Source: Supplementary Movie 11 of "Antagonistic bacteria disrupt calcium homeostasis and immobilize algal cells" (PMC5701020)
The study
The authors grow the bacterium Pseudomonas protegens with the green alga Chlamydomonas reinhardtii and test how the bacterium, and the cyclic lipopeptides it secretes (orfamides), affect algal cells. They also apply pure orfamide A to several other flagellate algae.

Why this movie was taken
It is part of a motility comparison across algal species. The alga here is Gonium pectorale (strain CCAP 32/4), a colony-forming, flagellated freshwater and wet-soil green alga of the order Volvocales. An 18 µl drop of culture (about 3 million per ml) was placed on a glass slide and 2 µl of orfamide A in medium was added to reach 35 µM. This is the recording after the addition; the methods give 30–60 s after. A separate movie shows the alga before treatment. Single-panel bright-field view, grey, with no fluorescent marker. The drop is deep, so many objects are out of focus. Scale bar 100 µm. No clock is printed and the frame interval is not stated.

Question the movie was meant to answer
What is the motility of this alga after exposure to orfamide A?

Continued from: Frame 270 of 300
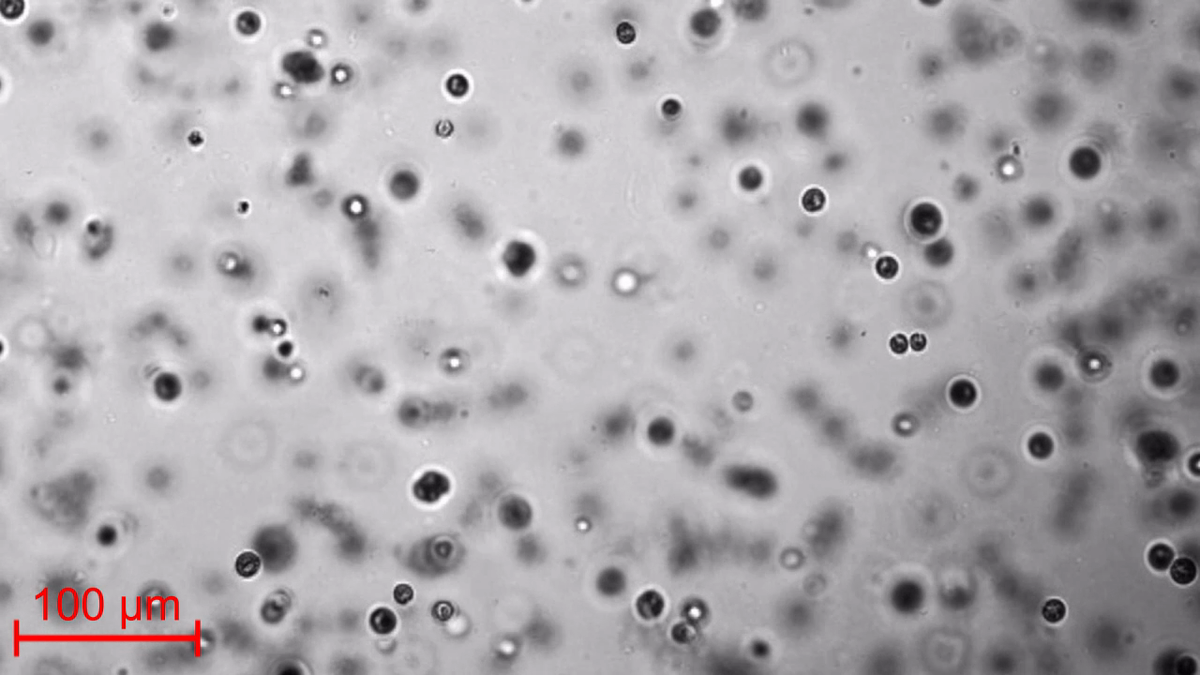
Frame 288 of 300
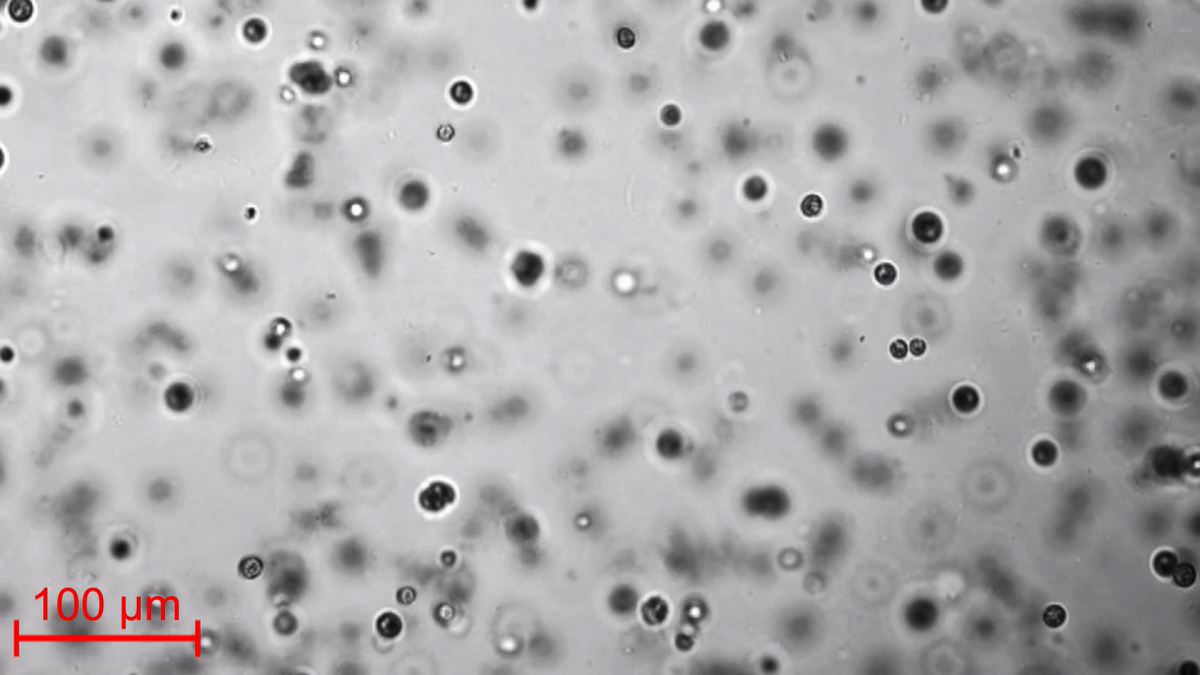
The algae still show no self-propulsion, and the same drift now undoes several apparent groupings. The oblique band I read as a possible plate rolling edge-on splits: its round, dark end advances steadily about 8 µm while its grainy rear hardly moves. That weakens the plate reading and favours overlap. Similarly, the mottled body around a small cell slides on by roughly 18 µm while that cell shifts about 6 µm, confirming passing rather than engulfment. The large round silhouette beside it drifts about 16 µm on a similar heading and becomes patchy, probably as overlapping cells come apart or a cluster turns.

Nearer focus, a compact cluster of a few cells tips slightly while drifting about 6 µm. It is probably a small colony turned slowly by shear, without the fast spin vigorous flagella would give. The joined pair shifts about 3 µm and holds its orientation. Focused cells stay outwardly intact, so effective thrust is still missing without visible lysis.

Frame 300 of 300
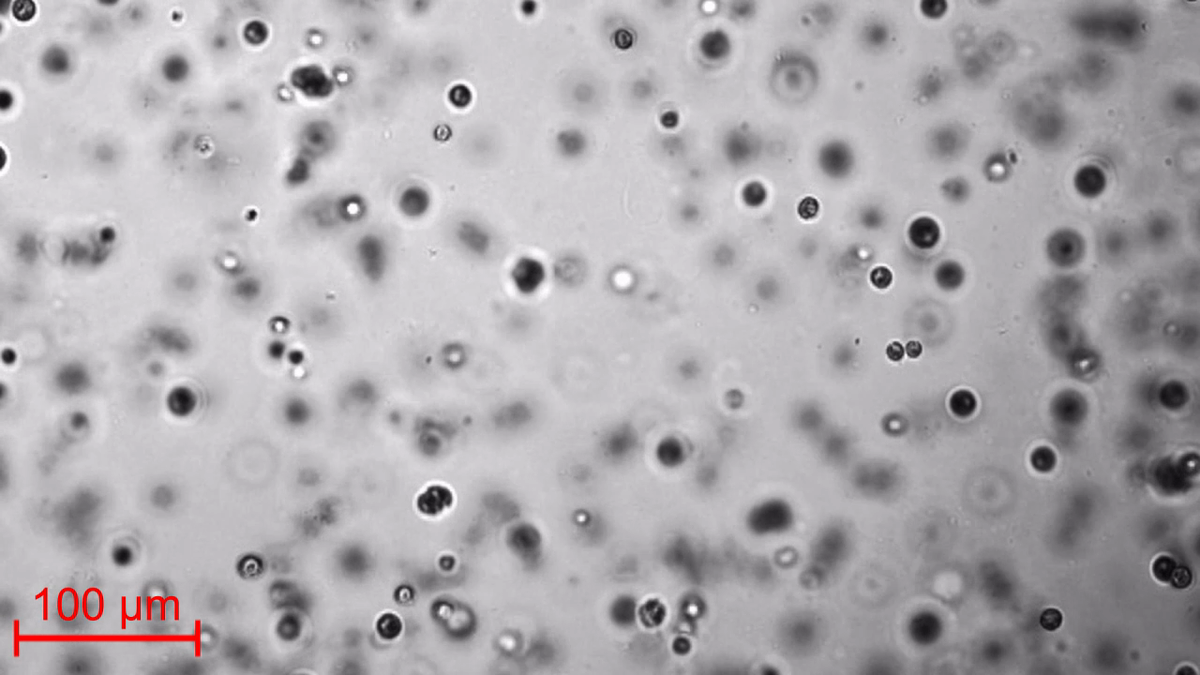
The algae end the recording without visible self-propulsion, and the fluid is still doing the sorting. Beyond the joined pair, a blurred mottled body slides steadily until it meets a bright-centred cell that slips slightly backward, forming an apparent curved chain; crossing depths explain this better than attachment. Near the drop's opposite side, a dark cell separates by a few micrometres from a bright-centred partner it had seemed joined to, and another mottled body drifts about 18 µm until it rings a slower small cell. The fast deep bodies keep one closely shared, steep heading.

A large dark oval body tilts gradually while drifting about 9 µm, as expected for a small cluster rolling in shear. The joined pair moves 2–3 µm without spinning.

Across the recording, I saw no convincing recovery of swimming and no visible lysis of focused cells. In the untreated recording many cells swim along curving, looping paths, so the loss of propulsion follows the addition of orfamide A. The compound probably disabled flagella through membrane and calcium disturbance, as it does in Chlamydomonas (PMC11009677), but shedding versus stalling remains unresolved.

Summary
Gonium cells normally swim by beating paired flagella, and matrix-held colonies swim as one unit. Here, nominally 30–60 s after 35 µM orfamide A, I could identify no self-propelled alga in frames 1–300; real time per frame is unknown. Circulating fluid carried cells at depth-dependent speeds. The joined pair drifted only about 30 µm overall without spinning, while the fastest blurred bodies covered about 15–28 µm between successive notes. These fast bodies kept nearly one heading at any moment and veered together, for example onto a steeper course by frame 163 and a much shallower one by frame 194. Many apparent mergers and separations were probably cells crossing at different depths. The group of four drifted slowly; between frames 56 and 149 several bodies passed across it and changed its outline, but its cells kept their arrangement until it blurred out of focus. Focused cells showed no evident bursting. In Chlamydomonas, orfamide A raises cytosolic calcium and causes flagellar shedding (PMC11009677); it probably disables Gonium's flagella in a related way, but membranes, calcium and flagella were not resolved.

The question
After exposure to orfamide A, Gonium shows no convincing swimming; its cells are effectively immotile and carried by fluid. Shared drift is apparent by frames 18–29, the joined pair never spins, and no recovery appears by frame 300. The untreated recording makes the contrast clear: many cells there trace curving, looping paths in all directions, with a typical heading change of about 48° in ten frames, against about 11° here. The answer is clear for cells near focus and well supported for blurred bodies, which turn in step rather than singly; weak beating in them could still be hidden. The steep track at frame 43 is smooth and straight like drift, and the backward movement at frame 70 has neighbours creeping the same way, so a return current probably explains it. Loss of swimming follows the addition, but no recording of Gonium given medium or solvent alone accompanies this pair. The movie also cannot distinguish shed flagella from stalled ones or show whether the effect is reversible.

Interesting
First, several cells, including one near mid-field, change from dark and blurred (frame 1) through sharp (137) to bright-centred (214), slowing as they go, while another bright-centred cell barely changes. Unpropelled cells may be sinking into slower fluid near the glass. Among cells I could follow, this order was about twice as common as the reverse, and some reversals involved clusters. Low to moderate confidence; circulation could contribute. Test with z-stacks, fixed beads and killed cells.

Second, most focused algae are single cells, although Gonium normally forms colonies. The untreated recording is also mostly single cells, with an eight-cell colony among them, so the culture was already largely unicellular and treatment need not have separated cells. I am sure of the observation, not of why the culture was so. Compare colony sizes by culture age and handling, with matrix staining.

Third, three blurred bodies below and beside the joined pair keep their order and roughly their spacing from frame 137 to 300, despite drifting about 50 µm or more. Matrix may link them, or they may share a fluid layer. Low confidence; test with matrix stain and three-dimensional tracking under controlled shear.

